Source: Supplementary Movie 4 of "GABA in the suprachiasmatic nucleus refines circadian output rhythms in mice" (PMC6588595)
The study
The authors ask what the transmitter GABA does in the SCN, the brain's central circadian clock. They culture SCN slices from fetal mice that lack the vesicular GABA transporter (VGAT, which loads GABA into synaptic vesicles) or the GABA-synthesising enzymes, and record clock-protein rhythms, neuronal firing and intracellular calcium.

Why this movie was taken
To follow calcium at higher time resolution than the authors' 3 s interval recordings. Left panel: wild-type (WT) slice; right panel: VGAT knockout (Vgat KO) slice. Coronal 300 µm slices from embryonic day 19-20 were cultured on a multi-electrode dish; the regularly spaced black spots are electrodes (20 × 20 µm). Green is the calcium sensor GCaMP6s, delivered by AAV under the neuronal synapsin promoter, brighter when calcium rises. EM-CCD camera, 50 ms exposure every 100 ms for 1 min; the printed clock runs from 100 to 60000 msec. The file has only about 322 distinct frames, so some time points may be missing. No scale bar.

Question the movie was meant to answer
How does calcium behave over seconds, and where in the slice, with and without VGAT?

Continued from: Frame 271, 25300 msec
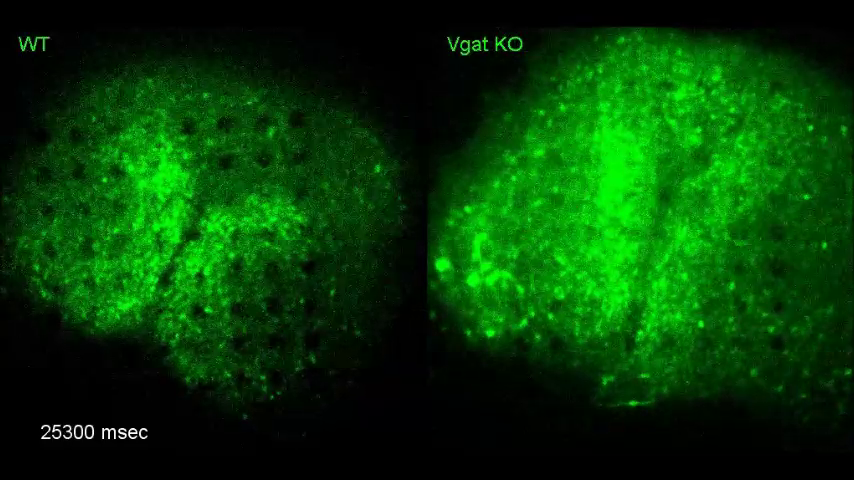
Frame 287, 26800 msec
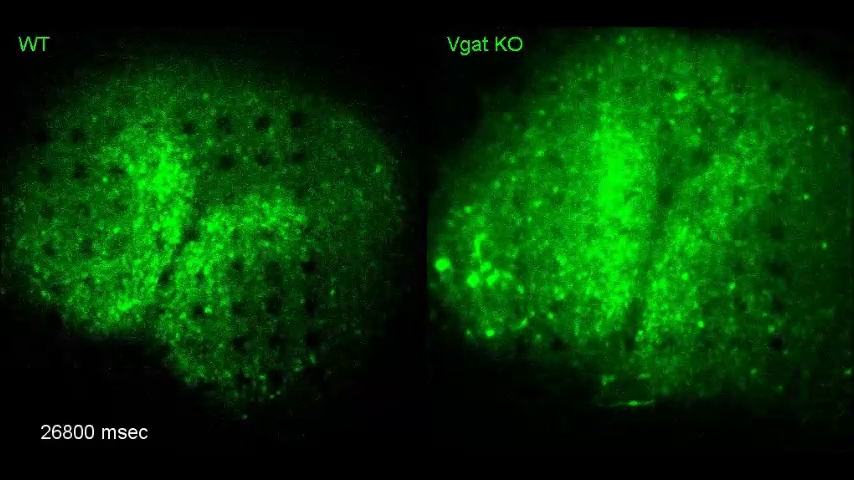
Neurons across the knockout hypothalamus keep clearing calcium, and no third burst appears. GCaMP6s signal sinks gradually, most visibly in the dorsal tissue flanking the midline, where scattered somata now stand against a dimmer background. The fall has lasted almost six seconds since the plateau, longer than sensor decay alone should take, so slow extrusion, mitochondrial calcium release or residual spiking probably stretches it.

The medial SCN band keeps its bright dorsal half, and the SCN across the cleft also holds its signal while its surroundings dim, supporting a standing signal on both sides of the cleft. In the lateral group, the same few cells stay very bright, so their signal is not simply following the general recovery.

In WT, the far-lateral neuron stays bright to about 26 s and then fades, fitting a brief solo spike burst rather than lasting activation. The surrounding WT tissue stays near rest, with no new shared burst.

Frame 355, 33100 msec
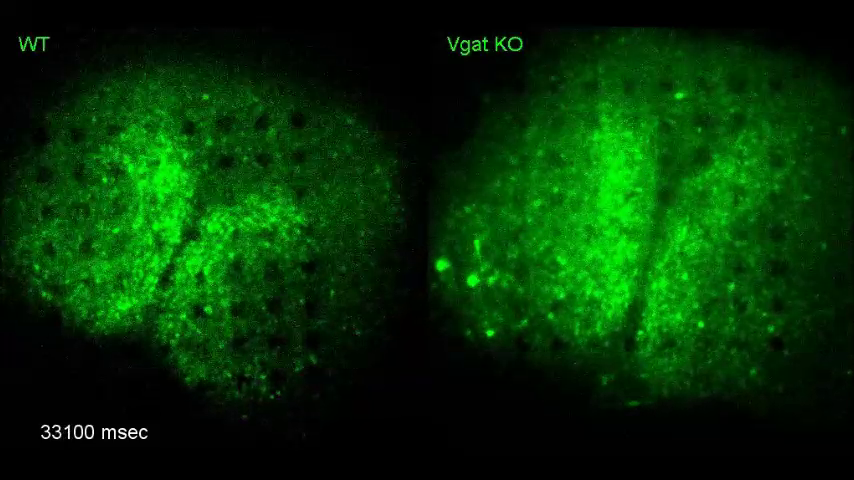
Neurons around the WT SCN fire a strong shared burst, while the knockout hypothalamus recovers with small, repeated flickers of shared activity. In WT, GCaMP6s signal above and lateral to the lobes jumps by 40 to 50% between 28.5 and 29.0 s and is back near rest by about 31 s, while the lobes change by about 2%. Earlier events came at irregular gaps of roughly 2 to 6 s, so this is not a strict rhythm. With VGAT present, inhibition may be what keeps them small and brief. One lateral WT neuron also stays bright on its own from about 27 s.

In the knockout, the slow decline stalls near 30 s, and dorsal, lateral and ventral midline tissue then rise together by a few percent near 30, 31.8 and 32.5 s, without the SCN. These look like weak afterdischarges of the burst network, far short of a third burst, and residual spiking could help explain the slow recovery. The SCN band returns to a granular, standing signal.

In the lateral group, the persistently bright somata and the process-like structure now fade at different rates, so slow calcium clearance or waning spiking fits them better than high sensor content alone.

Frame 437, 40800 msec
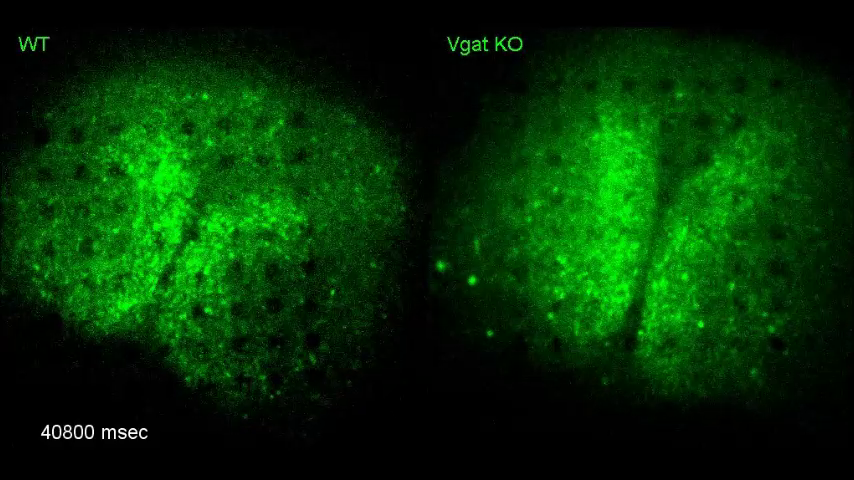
Neurons around the WT SCN become active together several times, while the knockout hypothalamus finishes its recovery. In WT, GCaMP6s signal above and lateral to the lobes lifts weakly near 34 s, swells slowly by about a quarter from 36.7 to 39 s, dips, then jumps by about a third from 40.2 to 40.8 s, with scattered small cell bodies emerging from the glow. These look like separate events of different sharpness, perhaps because different numbers of neurons join. The lobes again barely follow.

Knockout neurons give one more small shared flicker at 33.9 s, after which the signal falls faster and flattens by about 37 s. That speeding fits residual spiking having slowed the recovery until then. The hypothalamus settles almost a fifth below its pre-burst level, more than bleaching in WT would predict, so ongoing activity there is probably suppressed. In the authors' slower recording of what appears to be this slice, such dips follow the large bursts and ease over one to two minutes.

In the lateral group, most neighbours have faded and the process-like structure has weakened. The brightest somata also shrink and dim, which fits slow calcium clearance.

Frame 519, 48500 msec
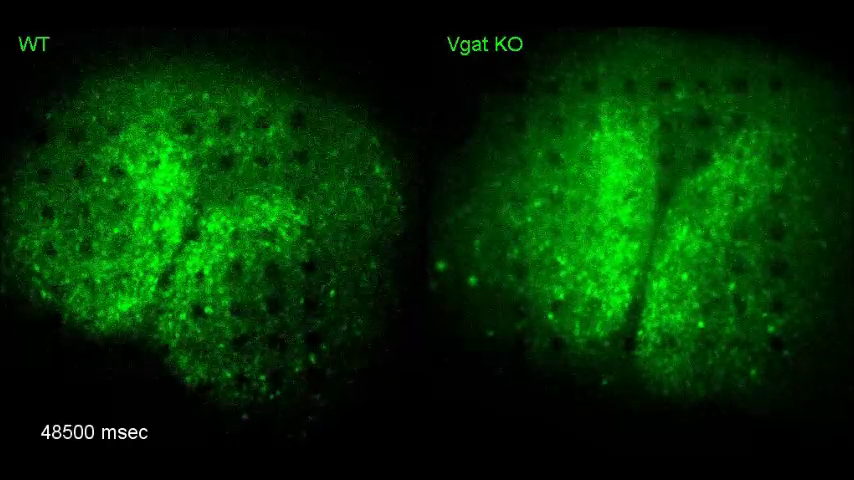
Neurons around the WT SCN fire their largest shared burst, while the knockout network stays silent. In WT, the raised GCaMP6s signal above and lateral to the lobes drains away by about 43 s, lifts weakly at 44.2 s, rests at 46 s, then climbs more than 50% by 47.2 s. It has a shoulder near 48 s and is fading by 48.5 s, so the network probably fired twice in quick succession. Some of the same small cell bodies and a short, process-like structure that stood out at 40.8 s light up again, so a recurring set of neurons seems to take part. Gaps of about 3 s between these events, after longer ones earlier, argue against a fixed rhythm. A far-lateral neuron flares alone from about 44 s, and the SCN lobes again barely follow.

Knockout neurons show no third burst about 27 s after their plateau. Large bursts in the authors' slower recording of what appears to be this slice come about 2 to 4.5 minutes apart, so this silence is expected. The brightest lateral somata keep shrinking and dimming, and the process-like structure beside them has almost vanished, supporting slow calcium clearance.

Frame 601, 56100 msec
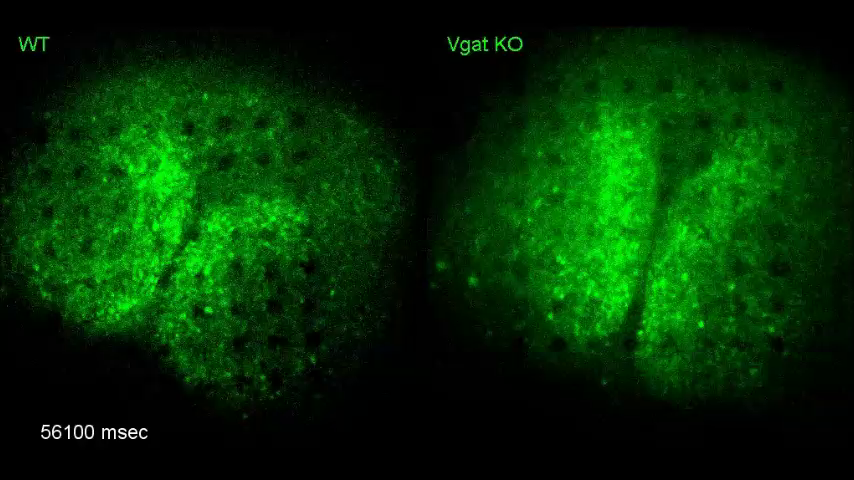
Neurons around the WT SCN rest, fire a clear shared burst and begin another, while the knockout network stays silent. In WT, the 47 s event drains away by about 49.5 s. GCaMP6s signal above and lateral to the lobes then jumps by about 40% between 52.2 and 52.9 s, in dorsal tissue on both sides of the midline as well as laterally, and returns to rest by 54.5 s. It is rising again at 56.1 s, so gaps between events vary from about 2 to 6 s. The abrupt onset, within half a second, fits a shared volley, and the lobes change by only 1 to 2%.

One far-lateral WT neuron brightens with the 52 s burst and outlasts it slightly. The same neuron flared alone near 25 s, so a single cell can fire either by itself or with the network.

Knockout neurons show no third burst about 35 s after their plateau. The two lateral somata change little now, so their remaining signal may be close to baseline.

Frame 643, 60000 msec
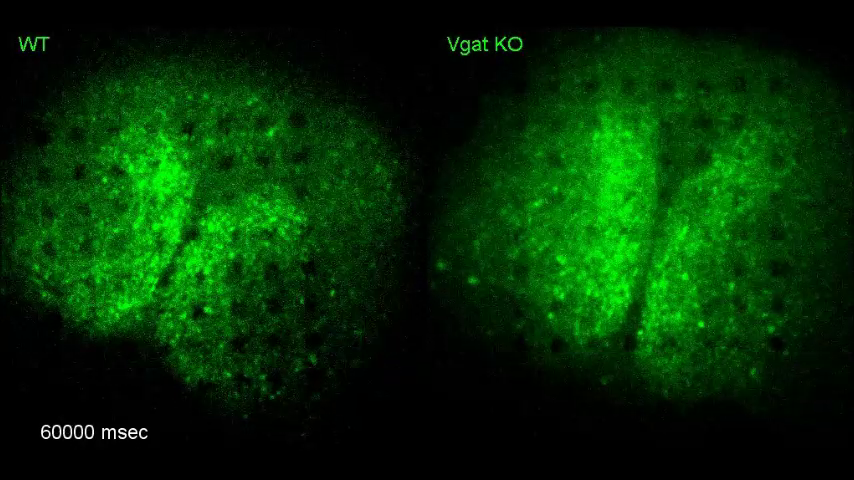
Neurons around the WT SCN complete another shared burst, and the knockout network stays silent to the end. In WT, the GCaMP6s rise that began at 56.1 s peaks near 56.5 s, about a third above rest, and is gone by 58.5 s. A far-lateral neuron flares by 57.4 s as the burst wanes, probably firing alone. From 59.5 s a cell and short process-like structure dorsal to the lobes brighten together with a weak rise in the tissue around them; this cell also lit up in the 47 s burst, so a small group event is probably starting.

Knockout neurons show no third burst about 39 s after their plateau. Their lateral somata hold steady close to their pre-burst level, while the surrounding tissue remains slightly below its own.

Over the minute, WT hypothalamus fires small, irregular events every 2 to 6 s and the knockout one cluster of large discharges, both wrapping around the SCN. This fits vesicular GABA restraining shared excitation there, but one slice per genotype cannot prove it. SCN neurons largely keep their plateau in both, although saturation hides part of the knockout's medial SCN.

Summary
SCN neurons combine slow, clock-driven daily firing with second-scale calcium signals produced by spikes. VGAT loads GABA and glycine into vesicles, so its loss should remove fast vesicular inhibition.

In WT, neurons of the SCN lobes held a nearly steady GCaMP6s level for the whole minute, which fits tonic, unsynchronised firing. The hypothalamus dorsal and lateral to them fired small shared bursts at irregular gaps of about 2 to 6 s, the clearest near 11, 19, 23.6, 29, 41, 47, 53 and 56.5 s. Each raised the signal by about 30 to 57% and drained within a few seconds. Some lateral neurons also flared alone, for example at 25 s.

In the knockout, neurons stayed steady until 17.4 s, when the hypothalamus around the SCN fired together on both sides. That burst peaked near 17.8 s and half subsided, then reignited at 18.7 s into a larger discharge that held to about 21 s. Calcium cleared over many seconds, with small shared flickers at 30 to 34 s, and settled below its pre-burst level. No third large burst followed by 60 s. Recurrent, probably glutamatergic, excitation and activity-dependent brakes could explain this sequence, but neither was tested.

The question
The movie largely answers it. In both genotypes, fast shared calcium rises wrap around the SCN while the SCN itself keeps a steady signal. The spared ovals match the PER2::LUC-marked SCN in the authors' recordings of what appear to be the same slices. With VGAT, surrounding events are frequent, small and brief. Without it, they are abrupt and large enough to saturate the display (17.4-17.8 s; 18.7 to about 21 s), compared with quiet frames at 0.1 and 60 s.

Knockout SCN tissue does brighten during the discharge, but its unsaturated cells keep the same contrast with their neighbours, so most of that gain is probably stray light. The medial SCN band saturates and cannot be tested at the peak. One slice per genotype cannot prove that VGAT loss is the cause. In the authors' slower 30 min recording of what appears to be this slice, large bursts recur about every 2 to 4.5 minutes.

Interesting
First, WT and knockout bursts occupy the same territory around the SCN, so the burst circuit is probably present in both and VGAT loss amplifies it. SCN neurons may be spared because few local excitatory connections link them. I am fairly sure of the sparing, but not of the cause. Unsaturated imaging of the medial SCN, then glutamate-receptor blockade, and GABA-receptor blockade in WT, would test this.

Second, the knockout fires a short burst, restarts within a second, discharges for longer, gives small afterdischarges and then falls quiet below its starting level. The longer discharge may engage stronger brakes, such as potassium currents. The pattern is clear, the mechanism a guess. Electrode spikes, stimulation at set delays and potassium-channel blockers would help.

Third, a few lateral knockout somata stay very bright at 26.8 s as neighbours dim, then fade almost to baseline by 60 s. They may clear calcium slowly, or keep firing as a distinct cell type. The slow fading is certain, the cause uncertain. Patch recording with calcium imaging, then cell-type staining, would separate these.

